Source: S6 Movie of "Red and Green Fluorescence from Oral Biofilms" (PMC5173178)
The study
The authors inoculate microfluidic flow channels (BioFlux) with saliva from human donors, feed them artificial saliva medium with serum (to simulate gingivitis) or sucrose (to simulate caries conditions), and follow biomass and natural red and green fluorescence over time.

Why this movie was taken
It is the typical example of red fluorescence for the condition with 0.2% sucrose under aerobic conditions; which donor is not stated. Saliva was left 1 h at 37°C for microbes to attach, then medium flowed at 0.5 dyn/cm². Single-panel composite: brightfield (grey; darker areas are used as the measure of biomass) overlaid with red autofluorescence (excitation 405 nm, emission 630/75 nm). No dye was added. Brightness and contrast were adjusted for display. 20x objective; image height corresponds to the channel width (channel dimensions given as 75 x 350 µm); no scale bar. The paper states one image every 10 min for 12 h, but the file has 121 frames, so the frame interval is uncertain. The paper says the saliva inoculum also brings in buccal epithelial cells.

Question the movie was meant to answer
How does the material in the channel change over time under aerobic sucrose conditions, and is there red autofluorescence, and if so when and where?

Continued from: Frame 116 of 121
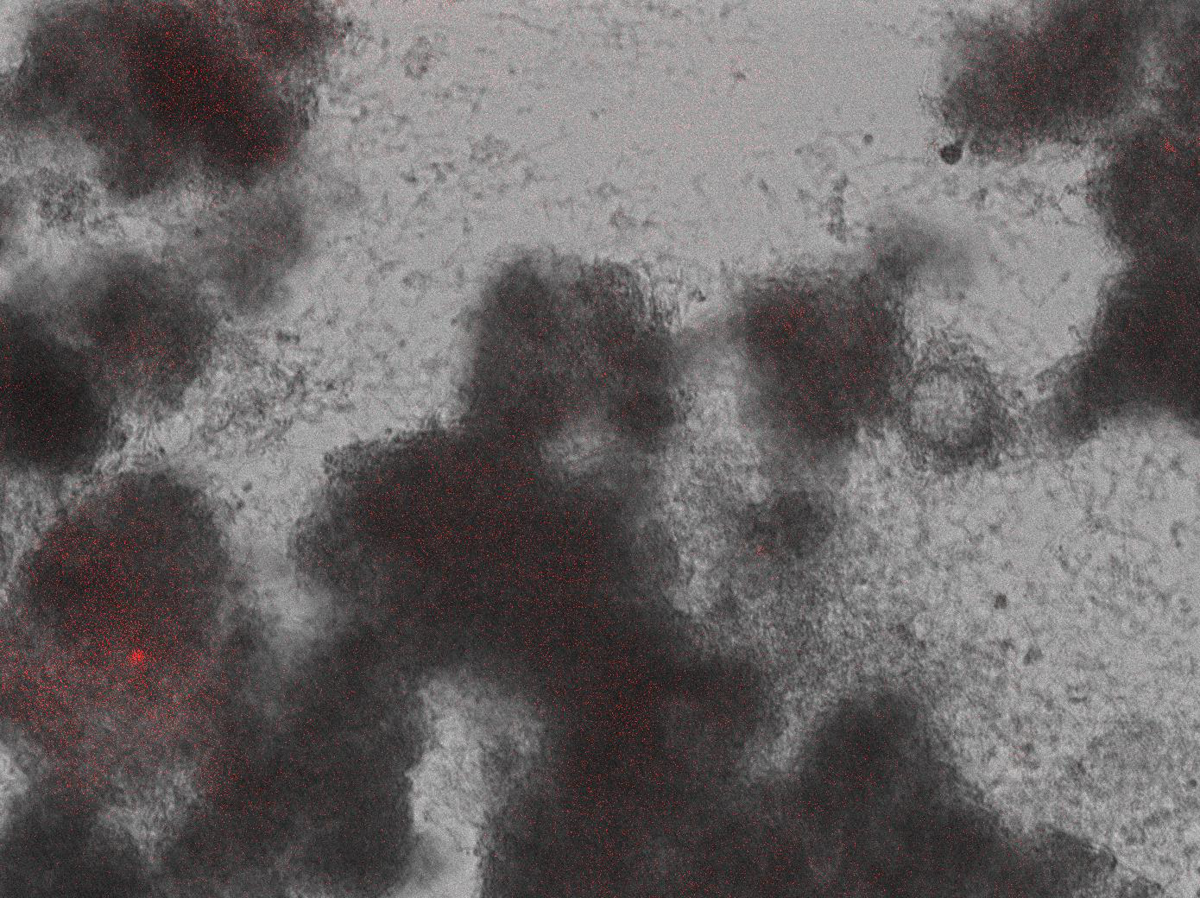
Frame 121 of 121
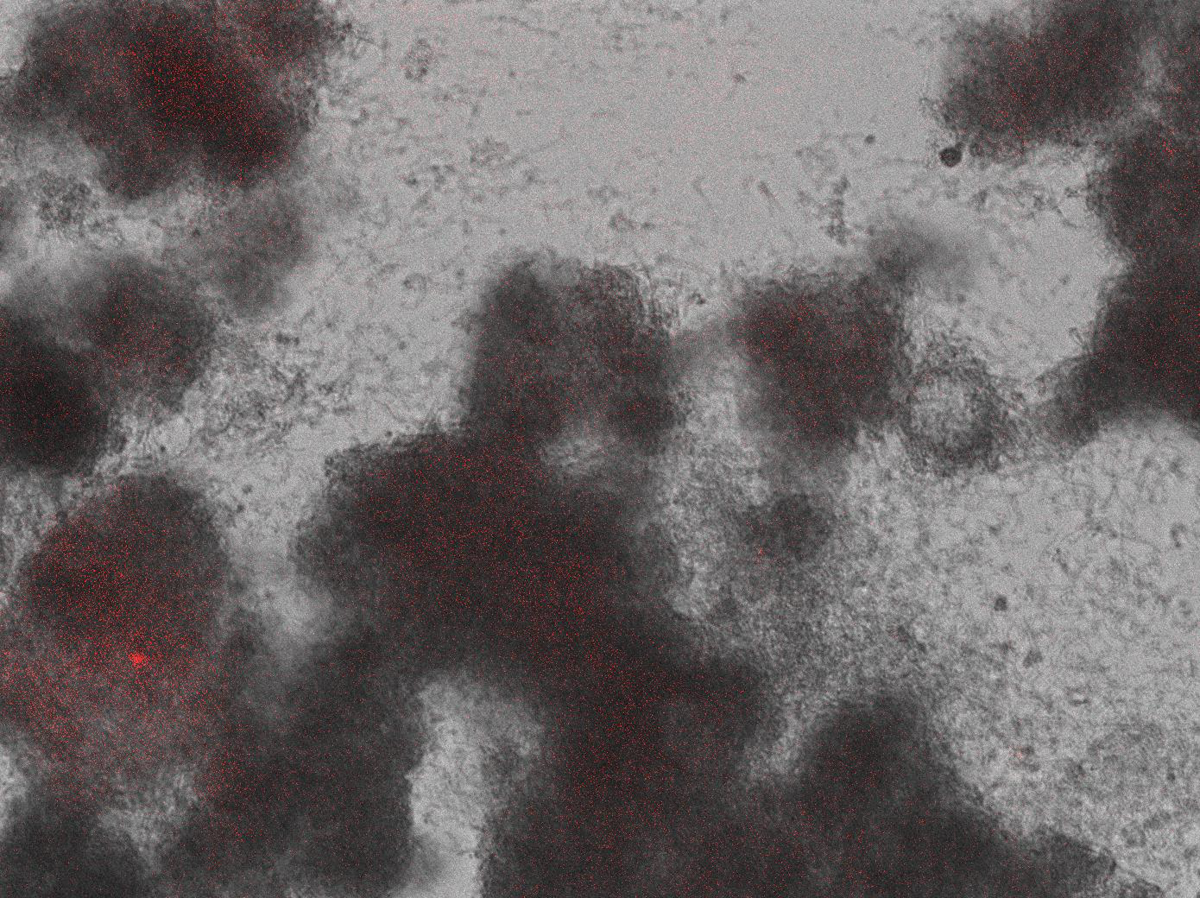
The biofilm ends the movie still at rest: through frame 121 no mass visibly grows, sheds a large piece or captures one, and residual cells on open wall show no clear division. Even two or three doublings should have visibly thickened that sparse cover, so growth there has probably almost stopped; thin aggregate margins have instead paled slightly since frame 66. My doubling counts assumed that these cells could grow like the early chains; some may be slower species. Weak flow with starvation or acid remains a likely cause, but is untested here.

Red fluorescence rises across several masses around frames 118 to 119 and then eases, within the earlier flicker; the bare wall brightens with them, so this is not convincing synthesis. It stays strongest in the lower upstream aggregate around its embedded bright body, so particular pieces probably retain a fluorophore, possibly porphyrin.

Overall, division built the early colonies, then sloughing and capture set the biomass. Credible biomass-associated red appeared only with the thick, shifting aggregates, patchily, and in the brightest piece it fell by about a third to a half during the standstill rather than rising.

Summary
A saliva-seeded oral biofilm first built biomass by division and later rearranged it by detachment and capture. Times are given as frames because the interval is uncertain (about 6 min if 121 frames span 12 h, 10 min as stated). Cover doubles about every three frames at its fastest, so 18 or 30 min; the slower value seems more plausible for oral streptococci, but this is a guess.

At frame 1 the wall held shed epithelial cells, probably buccal, and scattered microbes. By frame 2 flow had removed the largest epithelial clump, and by frame 16 founders were enlarging in place. From about frames 16 to 45 some lengthened into looping chains that became a mesh, while others formed compact microcolonies that fused. In Streptococcus mutans, sucrose-derived glucan turns loose chains into dense clusters (PMC13101519); matrix was not visible here.

Between frames 46 and 65 large pieces tore away and others lodged, often within one frame, far too fast for division. Cohesion within pieces probably exceeded their grip on the wall. From frame 66 to 121 the community stood nearly still: sparse cells on open wall showed no clear increase, and thin aggregate margins slowly paled. Weak flow with starvation or acid is a likely explanation, but none was measured.

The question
The movie answers this partly. Covered wall rises from almost nothing (frame 1) through separate colonies and mesh (12% at frame 34, 53% at frame 45) to thick, shifting aggregates covering almost 90% (frames 59 to 62). After the last sloughing it stays nearly constant, with a slight decline (frames 66 to 121).

Red autofluorescence is present. Small compact bodies show it from frame 30, but colonies growing in place do not convincingly. Credible biomass-associated red first appears at frame 47, with masses newly lodged or shifted, and is patchy. It peaks around frame 61, and later stays strongest in a lower upstream aggregate, where it falls by about a third to a half with shared flicker and no sustained rise. The study's green-fluorescence movie of the same field behaves differently early: dense mesh and microcolonies already glow green by about frames 42 to 46. One position and no spectra leave the source, its producers and any dependence on air or sucrose unresolved.

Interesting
1. Red signal differs between aggregates more than darkness or green signal does. At frame 52 an upper upstream piece is almost three times as red as an oval one that is about equally green in the companion movie. The reddest piece late on is also among the greenest, so amount of biomass contributes too. Particular pieces may carry porphyrin-producing species, or have different age or chemistry. I am fairly sure of the difference, but unsure of its cause. Emission spectra, followed by sampling and sequencing of bright and dim pieces, would test it.

2. Wall cells show no clear increase after frame 66, just when sloughing stops. A blocked channel could explain both by stalling flow and so limiting nutrients or trapping acid. But the anaerobic sucrose and anaerobic serum examples from the same study also cease large rearrangements, the former after about frame 51 with much open wall. A cause common to many channels, such as used-up medium or a fall in driving flow, is therefore at least as likely. I am confident of the standstill, not of the cause. Tracer beads, pH probes and viability stains, then fresh medium, would separate these.

3. The ring-outlined body that biomass repeatedly covers and uncovers is a microcolony. It grows from a faint dot around frame 18 to nearly 30 µm by frame 45 and keeps its place to the end, while the neighbouring mesh is stripped away. Its dark rim and pale centre suggest a smooth, compact dome, perhaps rich in glucan, that grips unusually well. I am sure of its growth and persistence, but its make-up is a guess. Glucan staining and species-specific probes across such colonies, with stepped shear, would test it.

